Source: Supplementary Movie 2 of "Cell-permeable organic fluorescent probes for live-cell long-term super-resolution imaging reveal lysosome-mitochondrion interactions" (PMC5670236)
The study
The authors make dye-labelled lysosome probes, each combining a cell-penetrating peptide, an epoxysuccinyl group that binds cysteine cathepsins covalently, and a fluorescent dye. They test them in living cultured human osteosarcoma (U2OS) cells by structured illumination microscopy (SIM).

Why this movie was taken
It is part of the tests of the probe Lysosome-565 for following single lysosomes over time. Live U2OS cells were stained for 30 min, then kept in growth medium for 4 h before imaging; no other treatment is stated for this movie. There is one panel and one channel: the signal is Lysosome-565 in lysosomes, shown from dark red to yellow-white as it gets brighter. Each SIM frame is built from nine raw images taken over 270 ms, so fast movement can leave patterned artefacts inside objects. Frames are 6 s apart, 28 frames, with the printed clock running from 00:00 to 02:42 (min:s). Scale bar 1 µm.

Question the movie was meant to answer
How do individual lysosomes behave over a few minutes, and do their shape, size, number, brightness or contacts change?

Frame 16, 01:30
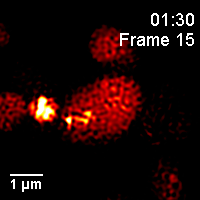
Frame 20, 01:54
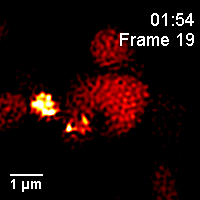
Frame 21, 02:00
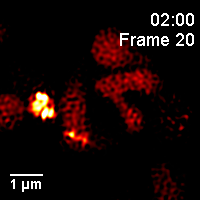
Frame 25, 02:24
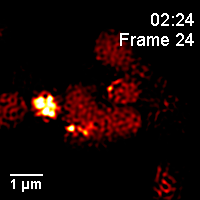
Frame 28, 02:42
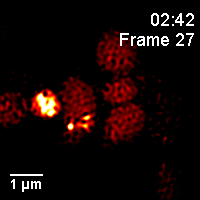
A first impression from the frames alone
Lysosomal material surrounds the same label-free space twice, and the organelle parts there. Frames show: a slit at 01:36 becomes a round cavity about 0.9 µm wide at 01:42, with only a thin rim on its lower side. It opens by 01:48, and the gap at 02:00 runs through the same place. At 02:06 to 02:18 the products form a second ring around that spot, and at 02:24 labelled material fills it. Inference: a roughly stationary unlabelled body (endosome, mitochondrion, lipid droplet, ER or actin structure) may indent the lysosome, be partly wrapped and help split it. The return to one spot is harder to explain by random deformation alone. An alternative is an enzyme-free vacuole that breaks through the lysosomal membrane. Established: ER contacts and ER-associated actin are linked to lysosome fission in other cells, but nothing here identifies the body.

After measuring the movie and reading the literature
A lysosome opens a gap, then splits there
In one of the two obvious lysosome divisions in six movies, the lysosome opened a deep gap about 0.9 micrometres wide and parted along it within about 20 seconds; whether anything sat in the gap is untested, and glowing material refilled the spot for one frame.

Nothing here can test what fills the gap: there is one channel, one plane and one event. The claim kept is narrow: in 1 of the 2 obvious lysosome fissions in six movies, a deep label-free gap came first and the organelle parted along it.

The gap is real. At one fixed spot, label was at full body level through 01:30, about half at 01:36 and 1% at 01:42, while control spots in the same organelle stayed bright. The dark area at 01:42 is 0.60-0.78 µm2, about 0.9 µm across. The lysosome has parted through this region by 02:00, and its pieces lie around it at 02:06-02:18.

Three measurements go against a body being surrounded twice. The first ring is barely a ring: its lower wall reaches 2.5-5.2 where most of the wall is 16-27, and 6 s later it is open. A closed outline appears only in frames 23 and 24. The spot never refills between the two, staying at or below 32% of body level from 01:42 to 02:18, so there is no return to explain. And full-strength label lies at the spot before 01:36 and again at 02:24, so no label-excluding object stayed there in focus.

Some measurements go against my own reading. The 01:42 void is round, sharp and dark. The void at 02:06 is within 0.07 µm of it, closer than 99% of random interior points, although frames are not independent. Region signal falls 37-38% at 02:00 and partly returns, which suggests movement in depth; two neighbours do not fall, but the top one dims by 19%.

The other fission, in Movie 1, had a shallow dent that reversed, and the later split had no cavity. Mitochondria in four two-colour movies touch or cap lysosomes but none was seen wrapped in the frames viewed.

Inference: a deformable lysosome bent and split, with cytosol in the gap (about 60%). An unlabelled organelle or ER/actin structure is next (about 23%), then an internal vacuole that opened (about 10%). Light damage may contribute: 15 W/cm2, heavy fading, and ROS promotes lysosome fragmentation elsewhere. That is untested.

The paper reports the shape change and three-way split. Its Supplementary Fig. 7 skips the 102 s frame and marks no gap. ER-linked actin at lysosome fission sites in U2OS is already reported (PMC11245118). What is left as new is one instance of a lasting gap before division.

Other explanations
1. An unlabelled organelle, ER or actin structure indents and cuts the lysosome: about 23%. For: round sharp void; same place within 0.07 µm at frame 22; parting along it; ER-linked actin marked 96-100% of 70 scored organelle fission events in U2OS (PMC11245118). Against: outline and size change every frame; full label at the spot through frame 16 and at frame 25; no marker here; 0 wrapped mitochondria seen in 4 two-colour movies. A thin ER/actin neck need not leave a 0.9 µm void. A body moving in depth is not excluded. 
2. Enzyme-free internal vacuole that opens outward: about 10%. For: slit to round void in 6 s with a faint lower rim. Against: no precursor void through frame 16; edge open at once; parting follows. 
3. SIM motion artefact alone: about 2%. Stripes occur in frames 23-24, but the void of frames 18-22 is far larger than the texture and control discs stay bright. 
4. Light damage as trigger (compatible with the others, untested): 15 W/cm2 here against 3-6 in most probe movies with heavy fading; laser light raised ROS, and ROS from other sources promoted lysosome fragmentation, in other cells (PMC8610251). Against: Movie 1, same power, split without a cavity. 
About 5% other.

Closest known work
Nearest: PMC11245118 (opened, passages): U2OS lysosome fission with ER-associated actin at the site before division; same cell line, organelle and process, but reports actin enrichment and constriction, not a micrometre void. Source PMC5670236 (opened): same event as shape change and three-way split, without the void. PMC8610251 (opened, passages): lysosome fission by vesiculation, tubulation or splitting; ROS promotes fragmentation; no void described there. PMC12934144 (opened, passages): microautophagy review; type 1 is a protruding arm around cargo, often with division; similar geometry, but no cargo is seen here. PMC3562189 (opened, passages): yeast vacuole fragmentation screen. PMC12896057 (abstract only): nexilin and endolysosome fission. Left as new: one described instance of a lasting 0.9 µm void preceding lysosome division, with a one-frame refill; mechanism not new or shown.

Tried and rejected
Tests the claim needs and that cannot be run: z-stack for folding, membrane marker for a lined cavity, second label for a body, many fissions for enrichment of voids at division sites (only 2 obvious fissions available). Closed-hole detector: hits near (38-45,110) come from my text mask blanking a saturated neighbour; four small 0.11-0.12 µm2 hits in Movie 5 were not followed up individually; it misses the open frame-18 void. Hull-gap detector: merged touching neighbours; counts not used. Random-position test: illustrative only, frames not independent. Searches 20-24, 29-32, 36: no title or abstract on a label-free void preceding mammalian lysosome fission; weak negative.

